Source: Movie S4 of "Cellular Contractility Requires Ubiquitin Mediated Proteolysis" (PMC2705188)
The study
The authors use time-lapse microscopy of cultured cells, with drugs and mutants, to examine how microtubules, the RhoA pathway and protein degradation relate to cell contractility.

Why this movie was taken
It compares an untreated cell with a drug-treated one. Both clips show mouse NIH3T3 fibroblasts stably expressing mCherry-α-tubulin, which reports tubulin and microtubules. In each clip the left panel is transmitted light (labelled BF; the paper calls it phase) and the right panel is mCherry-α-tubulin fluorescence, shown in grey. Clip A is an untreated control. In clip B, nocodazole, which impairs tubulin polymerisation (2 µM in the methods), was added one hour after the start. Cells were kept at 37°C. Elapsed minutes are printed at lower left: clip A opens at 0 min and the last frame of clip B reads 932 min. The clips are separate recordings, so the clock probably restarts between them. The frame interval is not stated and no scale bar is visible in the frames supplied.

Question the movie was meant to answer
How do cell shape, surface behaviour and the tubulin pattern change over time, particularly around mitosis, with and without nocodazole?

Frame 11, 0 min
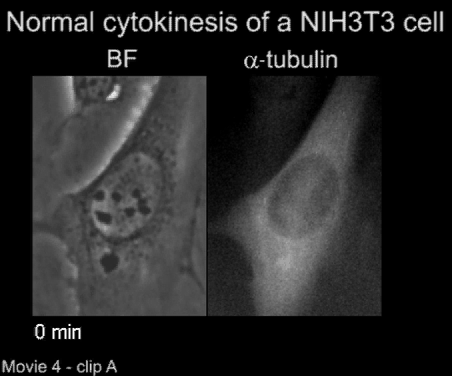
This fibroblast is still in interphase, spread flat and attached among its neighbours. Its nuclear envelope appears intact: phase shows a smooth oval nucleus with several dark, compact nucleoli, and mCherry-α-tubulin is largely excluded from it. Tubulin fills the cytoplasm and the tapering extensions. It is brightest just beside the nucleus, at a compact phase-dark body that could be a vesicle or dense inclusion, so this spot cannot simply be taken for the centrosome. Individual filaments are not resolved, so the haze combines polymer with free subunits. I see no condensed chromosomes, spindle, rounding or blebbing.

Two systems set this cell's shape. Microtubules organise the interior and support its elongated form, while actin and myosin II, activated through RhoA and its kinase ROCK, pull on the cortex and adhesions. The two are coupled: in other work, microtubule loss releases the RhoA activator GEF-H1 and raises contractility (PMC7399486). At mitosis, cells normally round up and rebuild the microtubules into a spindle, which then positions a narrow RhoA zone so that contraction is confined to the equator.

Clip A, titled as normal cytokinesis, provides this untreated baseline. Clip B will ask what happens to contractility, and to its timing around mitosis, when nocodazole prevents tubulin from polymerising.

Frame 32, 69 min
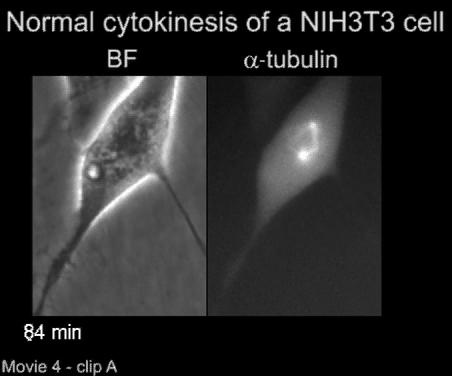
The cell has entered mitosis, with most visible change falling between 72 and 84 min on the movie's clock. Until then it stayed flat, with its nucleus and nucleoli visible. The bright tubulin spot beside the nucleus drew closer together with the phase-dark body, which turned into a ring around a bright centre, so it reports that body rather than a centrosome. A separate faint patch over the nucleus strengthened from about 56 to 72 min, and at 76 min two sharp foci appeared there, on opposite parts of a still-outlined nucleus. These are probably the centrosomes, nucleating more microtubules as they separate.

At 80 min the nucleus still excludes tubulin, but worm-like strands inside it in phase are probably condensing chromosomes. By 84 min the outline and nucleoli are gone, so the envelope has probably broken down, and tubulin sits in two unequal foci joined by a curved band, which fits an early, prometaphase-like spindle. In other cells, CDK1 activity drives this switch, as long interphase microtubules give way to short, dynamic ones around the centrosomes.

Meanwhile the body retracts and thickens, gaining bright phase edges and leaving thin retraction fibres, presumably through adhesion loss and RhoA-driven cortical tension. It is not yet fully round, and neither blebs nor a furrow are visible.

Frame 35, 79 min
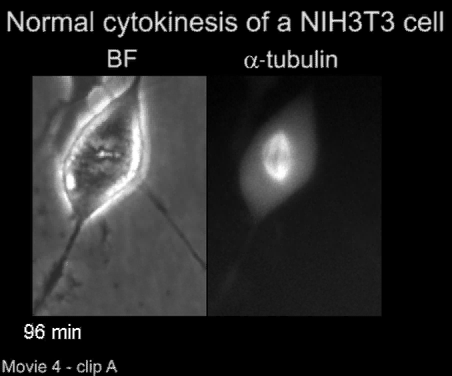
The cell has turned its two tubulin foci into a bipolar spindle within about 8 minutes and is probably nearing metaphase. At 88 min on the movie's clock, tubulin forms a compact, irregular mass around a darker core. By 92 min it is a fusiform spindle with opposite poles along the cell's long axis, and it is broader by 96 min. A line then crosses the cell's middle in phase, at right angles to the spindle, and probably marks chromosomes gathering at the plate. Without a DNA marker, full alignment is uncertain. In other cells, motors and captured kinetochores drive this assembly, while the checkpoint restrains APC/C until all kinetochores attach.

The cortex keeps drawing the body inward and thickening it, yet retraction fibres still anchor it in a lemon shape. These anchors may help orient the spindle. A pale lobe beside one edge could be a bleb or a neighbour's margin. No furrow or chromosome separation is visible.

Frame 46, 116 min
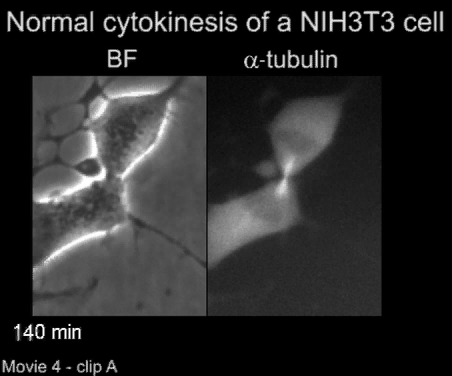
The cell has left metaphase, split its chromosomes and confined contraction to its equator. At 100 min on the movie's clock a bar still crosses the middle of the spindle; at 104 min two faint parallel bands probably mark early anaphase in a still lemon-shaped body. By 108 min a deep symmetric furrow already divides two rounded lobes, each holding a compact bar, probably chromosomes, so most ingression took about 4 minutes. By 112 min only a narrow waist remains and tubulin bundles cross it. In other cells, APC/C destroys cyclin B and securin, and centralspindlin on such bundles recruits Ect2 to activate RhoA there.

From 116 min the furrow has compacted those bundles into a narrow midbody. The lower daughter's trailing fibre swells into beads at 108–112 min and refills with cytoplasm by 116–120 min, and the daughters then flatten and re-extend, probably as cortical tension falls and adhesions rebuild. Tubulin-poor areas beside the bridge probably mark re-forming nuclei. I see no sustained blebbing. The bridge persists at 140 min, so abscission is not shown. The earlier pale lobe was probably a gap between neighbours' processes.

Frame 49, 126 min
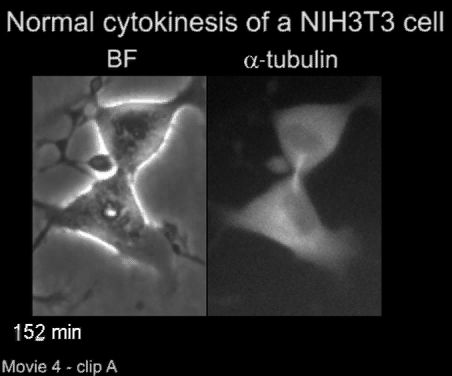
The daughters are now re-adopting interphase behaviour while still joined, and the lower one remodels most. By 144 min on the movie's clock it has withdrawn its broad lateral extension, leaving thin processes. By 152 min it has pushed out a thin, phase-grey lamella on the opposite side, and tubulin reaches only diffusely into it. Most of this spreading occurs after 148 min, so contraction and protrusion now act at different edges. Rac-driven actin assembly probably powers the lamella, as in other fibroblasts.

Each daughter's tubulin-poor oval is now clearer, which strengthens the case for re-formed nuclei. The tubulin bundles in the bridge look less intense and more drawn out, perhaps through partial disassembly or stretching by the spreading daughters, but continuity persists. Abscission often takes an hour or more in other cells.

The lower daughter has probably inherited the body that lay beside the mother's nucleus: a phase-bright spot hugged the cell's margin through mitosis and much of telophase, and it now moves deeper into the daughter as she flattens. It may be a vacuole or large vesicle. There is still no sustained blebbing.

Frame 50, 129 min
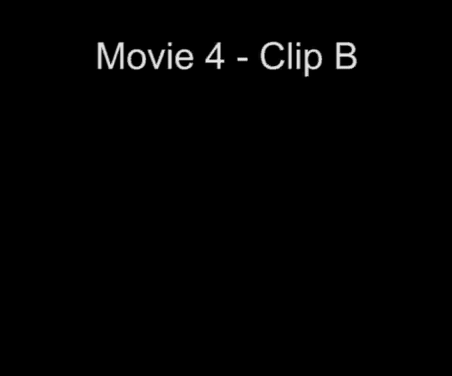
No cell is visible at this point: a title card separates the untreated recording from clip B, so the blank interval says nothing about the daughters' fate. When last seen, at 152 min on clip A's clock, the daughters were still joined by a tubulin-containing bridge, and abscission remains undocumented.

The control leaves a timing reference. Envelope breakdown was apparent by 84 min and a deep furrow by 108 min, so the cell took about 24 minutes to build a spindle, separate its chromosomes and begin dividing. Strong contraction was brief and confined to the equator, and respreading followed within minutes.

Clip B shows a different cell, probably on a restarted clock. In other cells, nocodazole prevents spindle assembly and the checkpoint holds them in mitosis, often for hours. The open question is whether contractility stays restrained during such an arrest, and what happens to it on exit without microtubules to focus RhoA.

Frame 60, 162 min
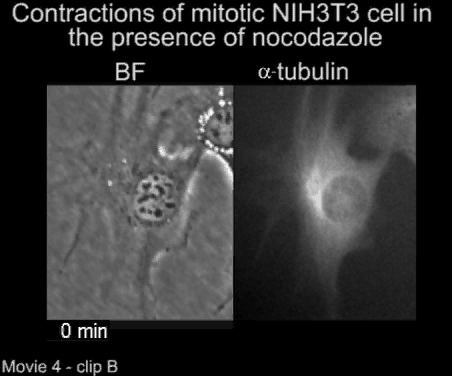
The second fibroblast starts drug-free and in interphase, so it serves as its own control. The printed clock has restarted at 0 min, and nocodazole arrives only an hour later. The cell lies flat, drawn into long processes beside a cell-free gap, and its nuclear envelope appears intact: a sharp oval nucleus largely excludes mCherry-α-tubulin, with the faint signal over it probably coming from cytoplasm above and below.

Tubulin is brightest against one side of the nucleus, probably where microtubules converge on the centrosome, and streaks run from there into the processes. The cell therefore still has a polarised array for the drug to dismantle.

Phase shows many dark bodies in the nucleus, some elongated. They are probably nucleoli, perhaps with mouse chromocentres; early chromatin condensation is possible, but one time point cannot show it. There is no rounding or blebbing, so the contractions named in the title have not begun. The neighbour's perinuclear ring of phase-bright granules may be lipid droplets or vesicles.

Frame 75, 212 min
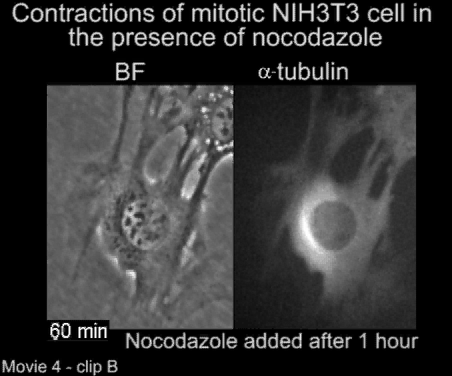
Nocodazole has probably begun dismantling the microtubule array, and this still-interphase cell is contracting. For the first 52 min the cell was fairly stable: it spread into the notch beside its lower process, while gaps opened between the processes facing its neighbour. The change came between 52 and 60 min. It was already under way at 56 min, one frame before the addition label appears, so the drug probably went in slightly before the label, or medium handling contributed. The fibrous tubulin streaks gave way to a smoother haze around much of the nucleus, as expected if polymer becomes free subunits. A sharp crescent remains beside the nucleus, perhaps resistant microtubules near the centrosome or thickened cytoplasm.

At the same time the margin retreated into scalloped, phase-bright edges, the processes thinned, and dark granules became prominent around the nucleus. A focus change at drug addition may sharpen these details, but would not explain the altered outline. Released GEF-H1 activating RhoA and myosin II is a likely cause, though neither is imaged.

The nucleus stays intact with its dark bodies persisting, which weakens my earlier suggestion of early chromatin condensation. There is no mitotic rounding or clear blebbing yet.

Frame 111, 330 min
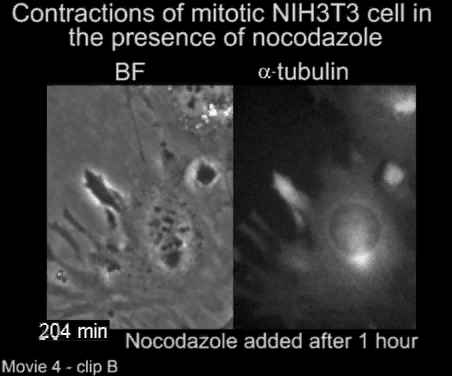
Nocodazole has probably stripped most of the microtubule array, yet this fibroblast is still in interphase 144 min after the addition time. The collapse is fast. By 64 min on the movie's clock the cell has torn back from one side, opening a wide gap to its neighbour, and by 68 min the perinuclear crescent and fibrous streaks have given way to an almost even mCherry-α-tubulin haze, so the crescent was not a lasting, drug-resistant array. In the study's Movie S1, nocodazole erases resolved filaments equally quickly, within 4–8 min.

The linking processes are reduced to threads by 84 min. By 108 min concave margins hang between pointed attachments, as expected of a cortex under actomyosin tension. That contraction is not sustained: the cell respreads by 132 min and flattens further by 204 min, so protrusion still works without an obvious microtubule array.

From 156 min tubulin gathers beside the nucleus and partly over it. By 204 min this focus coincides with a phase-dark lump; thick cytoplasm seems likelier than polymer, though a centrosomal remnant is possible. From about 172 min other tubulin-bright lumps form at the cell's margins, probably where processes or edges let go and curl up. The nucleus keeps its rim and dark bodies; mitotic rounding and blebbing have not begun.

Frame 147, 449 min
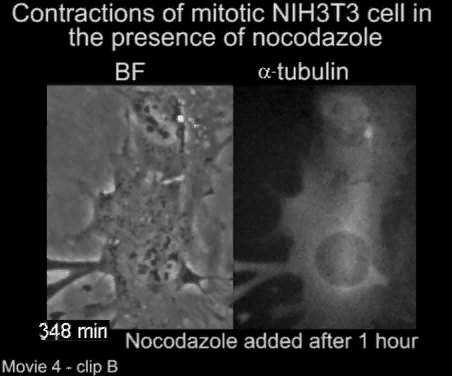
Nearly five hours after nocodazole was added, this fibroblast is still in interphase, slowly alternating between pulling in and re-spreading. The largest tubulin-bright lump thins by 236 min on the movie's clock into a thick process rooted in the cell's margin and flattens away by 244–252 min, so it was probably part of the curled-up edge rather than a lost fragment; a smaller dark lump stays at the margin to about 288 min. By 252 min the free margin has become a fringe of pointed processes, then by 276–300 min smooth concave arcs between anchors, as expected when cortical tension pulls against a few adhesions. Meanwhile the cell extends back toward its neighbour and makes broad contact by 300 min; a thin, tubulin-poor seam between them at 348 min suggests apposed edges rather than fusion.

The nuclear tubulin focus spreads into a crescent at 228 min, shifts along the nuclear rim and fades by 300–324 min, leaving an almost even haze. This makes a stable microtubule remnant unlikely; it was probably thick perinuclear cytoplasm or a transient pool of tubulin.

The nucleus still excludes most tubulin behind a sharp round border and keeps its dark bodies, so mitotic entry, rounding and blebbing have yet to appear.

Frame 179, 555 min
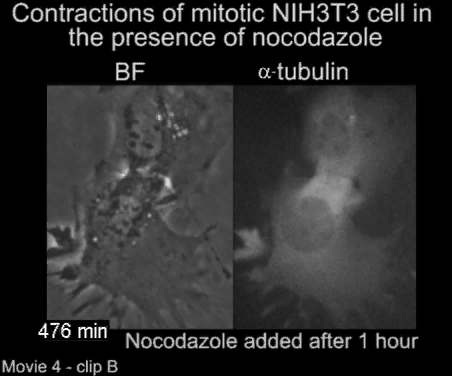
The fibroblast is still in interphase about seven hours after nocodazole addition, but it has now become strongly asymmetric. Between 412 and 476 min on the movie's clock, the nucleus and surrounding granules shift away from the lower free margin toward the neighbour. A broad, granule-poor lamella occupies the opposite side, with only diffuse tubulin. Polarised spreading therefore continues without an obvious microtubule array, probably through actin assembly at one side and actomyosin pulling at the other.

Tubulin brightens between nucleus and neighbour by 456 min, where the margin has narrowed. Gathered, thickened cytoplasm fits better than regrown polymer, since no filaments appear. Processes at the left edge shorten into tubulin-bright lumps at 368–392 min, supporting retraction as the origin of the earlier ones.

At 392 min, a tubulin band crosses the nucleus beside a phase-visible cleft. It is not a spindle: the round, tubulin-poor nucleus persists to 476 min. The thin process ending there probably folded over or indented it. Mitotic rounding and sustained blebbing remain absent.

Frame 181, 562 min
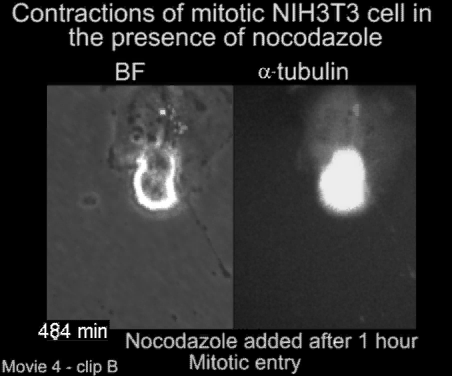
About seven hours into nocodazole, this fibroblast enters mitosis and rounds up almost completely within 8 minutes. Most of the collapse takes under 4: by 480 min on the movie's clock, labelled "Mitotic entry", the broad lamella and left-edge processes are gone, leaving a curved, phase-bright body with one trailing fibre. By 484 min that fibre has retracted too, and the cell is a compact, notched body against its neighbour. CDK1-driven adhesion loss and RhoA–myosin II tension probably power this, so rounding does not need an extensive microtubule array. The control rounded less fully and kept its retraction fibres; GEF-H1 released by microtubule loss might add tension here, but this is one cell of each.

A paler zone in tubulin at 480 min probably marks the nucleus. The later brightness reflects thickened cytoplasm and saturates the image, so envelope breakdown and spindle absence cannot be judged. The notch faces the neighbour contact and is not evidence of a furrow; repeated blebbing is not yet visible.

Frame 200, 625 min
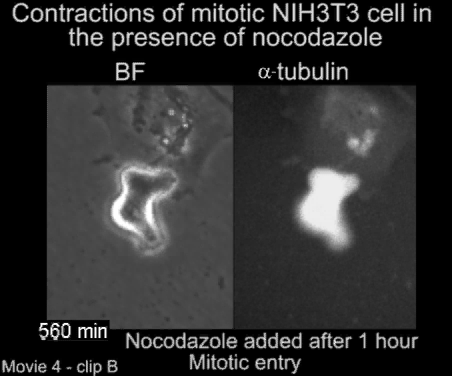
About an hour after mitotic entry, the fibroblast's cortex switches from uniform rounding to lopsided contraction. The notch closes as the body becomes nearly spherical by 508 min on the movie's clock, and the cell stays compact through 528 min. One flank straightens by 532 min and is visibly dented by 540 min; the dent deepens, and by 560 min the body is twisted and waisted, with lobes at its corners. Actomyosin probably tightens in one region and pressure drives cytoplasm elsewhere; the dimmer tubulin in the emerging lobes suggests thin ends.

Without microtubules to focus RhoA at an equator, contraction could settle anywhere. This is not a convincing furrow: the control's cut was symmetric and confined to its middle. Slippage from mitosis usually takes hours, so the cell is probably still arrested, but the saturated tubulin cannot confirm that. Mitotic exit need not be invoked: in the study's Movie S5, a cell held in mitosis by non-degradable cyclin B1 pinched into lobes within 16 min of the nocodazole label appearing.

A tubulin-containing strand over the neighbour separates by 536 min and gathers into lumps, probably cytoplasm left behind as the cell detached, though it could be the neighbour's own.

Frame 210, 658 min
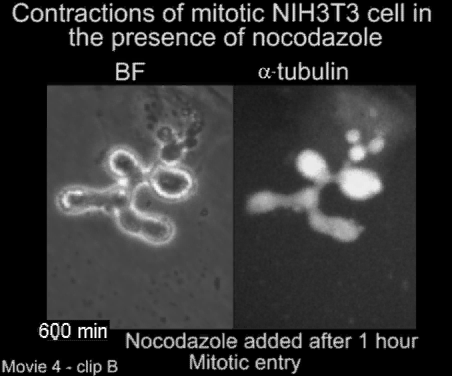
The fibroblast's cortex now contracts at several places at once, breaking the body into lobes joined by narrow necks. The waist tightens by 572 min on the movie's clock. By 580 min the cell has about four lobes, and by 588 min one flank has become a long arm. Actomyosin rings or bands probably squeeze cytoplasm between compartments: by 600 min tubulin has dimmed in the two lower arms while the lobe nearest the neighbour has swollen and brightened.

This thinning relieves the saturation, revealing smooth tubulin without a spindle or the bundles seen across the control's furrow. The necks still carry tubulin, so this is severe deformation rather than completed division. About two hours after mitotic entry, arrest and early slippage both remain possible without a chromosome or cyclin B marker.

The lumps over the neighbour round up and brighten by 600 min, and a faint strand reaches toward them at 572–580 min, so I was probably too quick to call them detached; they may be inflating, still-tethered remnants.

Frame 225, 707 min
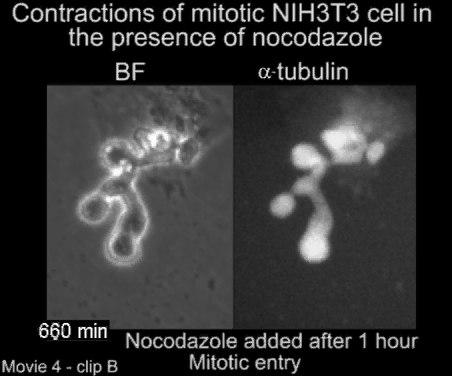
The fibroblast now contracts in repeated, reversible waves, with its cortex squeezing cytoplasm from lobe to lobe without cutting any main lobe free. The hub between the arms fills with tubulin at 612–616, again at 624–628 and once more at 636 min on the movie's clock, then thins by 640 min. One lower arm is pinched into two beads at 652 min, but by 660 min that constriction has relaxed and its tip has swollen. The other arm shortens to a ball on a narrow neck. Actomyosin bands probably form, relax and reappear elsewhere, with no midzone microtubules to fix RhoA in one place.

The lobe nearest the neighbour crumples into blebs and appears to merge with the lumps there by 628 min, before subdividing again. Those lumps therefore probably belong to this cell.

Contraction has outlasted the control's furrowing many times over. Such contraction does not by itself indicate mitotic slippage: cells locked in mitosis by non-degradable cyclin B1 also contract in nocodazole (Movie S5 of the study), so this cell may still be arrested three hours after entry. Apoptotic blebbing, also ROCK-driven in other cells, remains an alternative, but reversible refilling argues against terminal fragmentation so far.

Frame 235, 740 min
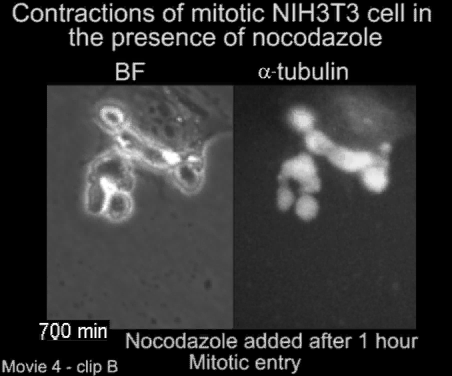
The fibroblast is still contracting nearly four hours after mitotic entry, and its cortex is now narrowing the link between two halves. By 668 min on the movie's clock, the longer lower arm has shortened and its tip has dimmed, while a bright ball fills the junction at 672 min, consistent with actomyosin squeezing cytoplasm upward. From 680 min the lower arms fold together into a dimmer horseshoe, and little tubulin spans the gap to the upper half. A thin neck or overlap would look the same, so scission is not established. No bundles or midbody mark the site, unlike the control's bridge.

The upper half blebs into a cluster at 688 min, then draws into a smooth, lobed rod by 700 min. The lumps over the neighbour clear with it, strengthening their assignment to this cell. The neighbour, still spread with a visible nucleus in the same drug, shows that microtubule loss alone is insufficient for violent contraction. Mitosis supplies both a cell-cycle state and a rounded, poorly attached body, and the second may matter more: trypsin-detached NIH3T3 cells in nocodazole also deform into lobes (Movie S3 of the study). Such vigorous reshaping still argues against a dead cell, but not against early apoptosis.

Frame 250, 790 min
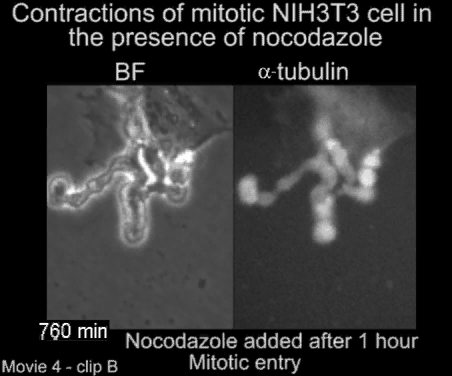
The fibroblast is still contracting about 4 h 40 min after mitotic entry, and it is being squeezed from rounded lobes into a branched set of tubes with swollen ends. The two halves are visibly linked again by 704–712 min on the movie's clock, and by 740 min several arms radiate from a shared hub. The apparent gap at 700 min was therefore a thin neck or an overlap rather than scission.

Tubulin-rich cytoplasm shifts quickly: the arch over the lower arms is bright at 732 min, one arm's tip swells at 740 min, and another's at 744 min. That arm is long, thin and beaded by 752–760 min. Actomyosin probably tightens along whole arms, driving cytoplasm into whichever end is softer, and thin tubes under such tension tend to pearl. The lower arms' tips meet and then part by 740 min, so they touched without fusing.

The smooth signal shows no spindle or midzone bundles. Continued refilling still weighs against terminal fragmentation, but neither mitotic slippage nor early apoptosis can be settled without chromosome or caspase markers.

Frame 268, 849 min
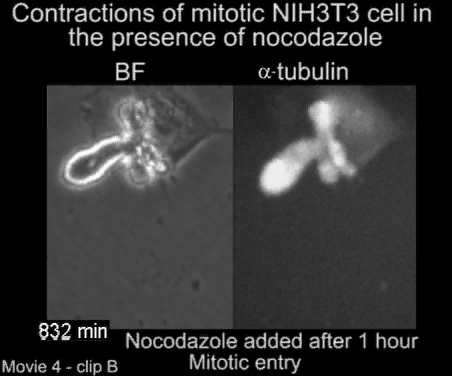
The fibroblast has pushed its cortical contraction to an extreme and then partly reversed it, gathering much of its cytoplasm into one large lobe nearly six hours after mitotic entry. Its thin arms are strings of beads by 768–780 min on the movie's clock. At 784 min tubulin-rich cytoplasm pools in a thick mass beside the neighbour while the beaded arms radiate outward, and by 796 min that mass has itself become a loop of beads. Uniform actomyosin tension along a tube could produce this pearling without a separate contractile ring at every neck.

The arms then shorten between 808 and 820 min, and by 832 min one smooth, phase-bright lobe has inflated while the other branches stay small. Cytoplasm has probably flowed into the region where the cortex is weakest.

Recovery of the arms without obvious stranded fragments further weakens terminal apoptotic fragmentation, although the longest arm left the field for part of this time. Tubulin still shows no spindle or midzone bundles, though saturation in the large lobe limits that reading. Mitotic slippage remains unproven.

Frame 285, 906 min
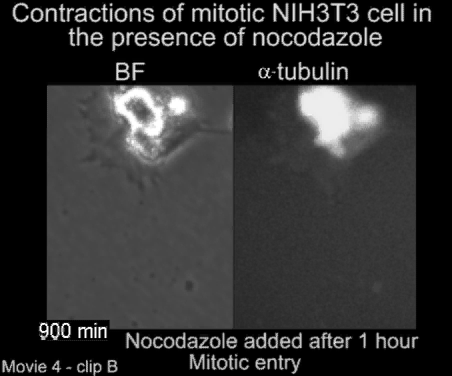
The fibroblast is still contracting seven hours after mitotic entry, but it has also begun to spread a thin margin onto the substrate. The large lobe empties into several arms by 844 min on the movie's clock, and tubulin-rich cytoplasm moves into an upper branch that leaves the field by 856 min. The branches collapse into a compact mass by 868–876 min, yet at 880–884 min the cell branches again and throws out a round lobe on one flank before drawing into an elongated body by 888 min and shifting upward by 900 min, with a bleb over the neighbour.

A few fine phase-dark spikes show at its base by 856 min and become conspicuous from 868 min; by 900 min they fan well outward with barely detectable tubulin. They are probably new adhesive protrusions, driven by actin assembly without an obvious microtubule array; uncovered retraction fibres are possible but fit their outward growth less well. Renewed adhesion favours mitotic exit by slippage over early apoptosis, though nuclear re-formation is not visible and the saturated tubulin could hide internal structure. An untransfected nocodazole-treated cell in the study's Movie S6 likewise contracted and then flattened, with a tubulin-excluding nucleus, nearly five hours after entering mitosis. The control respread within minutes of furrowing, whereas here contraction and spreading overlap.

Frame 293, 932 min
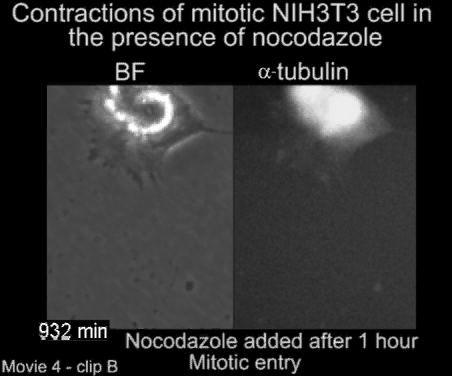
The fibroblast ends the movie still contracting, seven and a half hours after mitotic entry, but now above an anchored base. Its thick body reshapes within minutes: the bleb over the neighbour is gone by 904 min on the movie's clock, leaving a waisted rod, and another lobe bulges there at 908 min. Tubulin-rich cytoplasm pools in the body's lower end at 912 min, stretches out at 916 min, rounds up again by 920 min, then shifts toward the neighbour by 928–932 min, with small blebs along the opposite flank.

The dark spikes stay in place throughout, and a thin grey margin with faint tubulin becomes clearer between them and the body. This supports adhesive spreading over passive retraction fibres. Actin assembly and adhesions probably hold the edge while RhoA-driven myosin II squeezes the cortex above.

Mitotic slippage remains the likelier explanation, but saturated tubulin and cropping of the cell hide any nucleus. No stable, completed division is visible. The flatter neighbour, with its nucleus discernible at 912–920 min, shows none of this violent contraction in the same drug.

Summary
Fibroblasts use RhoA-driven actomyosin for contraction and microtubules to direct where it acts; here only shape and tubulin were visible. Times are on each clip's printed clock. In clip A, the untreated cell showed two tubulin foci over its nucleus at 76 min, lost its nuclear outline by 84 min, had a bipolar spindle by 92 min and a deep equatorial furrow by 108 min. Its daughters respread from about 116–120 min, still joined by a tubulin-containing bridge at 152 min.

In clip B, nocodazole was added at about 60 min. Fibrous tubulin gave way to haze by 68 min as the cell tore back from its neighbour, yet it respread and stayed in interphase for about seven hours. It rounded up within 8 minutes around 480 min, stayed compact until about 528 min, then deformed lopsidedly. From about 572 min its cortex squeezed cytoplasm repeatedly and reversibly between lobes, tubes and beads. From about 856–868 min a spiky, thin margin spread around its base while the body above kept contracting to 932 min. No stable, completed division was seen.

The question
The movie answers this partly. It clearly shows the contrast in shape and surface behaviour: untreated, contraction was brief and equatorial, between a spindle (92–104 min, clip A) and a midbody (116–152 min). With nocodazole, interphase retraction was quick but limited and reversible (56–476 min, clip B), whereas after mitotic rounding contraction became violent, unfocused and prolonged (540–932 min; 660 min is typical). Tubulin lost its fibrous pattern and later showed no spindle or midzone bundles where unsaturated. The movie does not establish cause or cell-cycle state: RhoA, myosin, chromosomes and cyclin B are unmarked, saturation hides structure, and each condition has one cell, without a drug-vehicle control. The study's Movie S3 shows trypsin-detached cells also contracting in nocodazole, so rounding and weak adhesion may matter as much as mitosis itself.

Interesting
First, the compact cell waited about 50 minutes after rounding before contracting unevenly. Mitotic arrest by itself is unlikely to be the restraint: in the study's Movie S5, a cell held in mitosis by non-degradable cyclin B1 kept one body until nocodazole removed its spindle, then pinched into lobes within 16 min. A slow build-up of RhoA activity or a gradual loss of attachment could explain the delay, which is clear in this cell though its cause is uncertain; imaging cyclin B, chromosomes and a RhoA sensor together, and comparing cells detached before or after drug addition, would test it.

Second, from 752–796 min thin arms became beaded, and by 820 min they had shortened without obvious stranded fragments. Uniform cortical tension could make tubes pearl without a contractile ring at each neck. I am confident of the beading, but only moderately of the mechanism; faster imaging of myosin II and septins or anillin, with local laser cuts and ROCK inhibition, could separate these.

Third, the cell spread a spiky margin from about 856–868 min while its body still contracted, suggesting adhesion can recover before contractility falls. I am fairly confident of spreading, though retraction fibres are possible and slippage is unproven. Paxillin, actin and nuclear-envelope markers, with a caspase reporter and Rac inhibition, would test this.

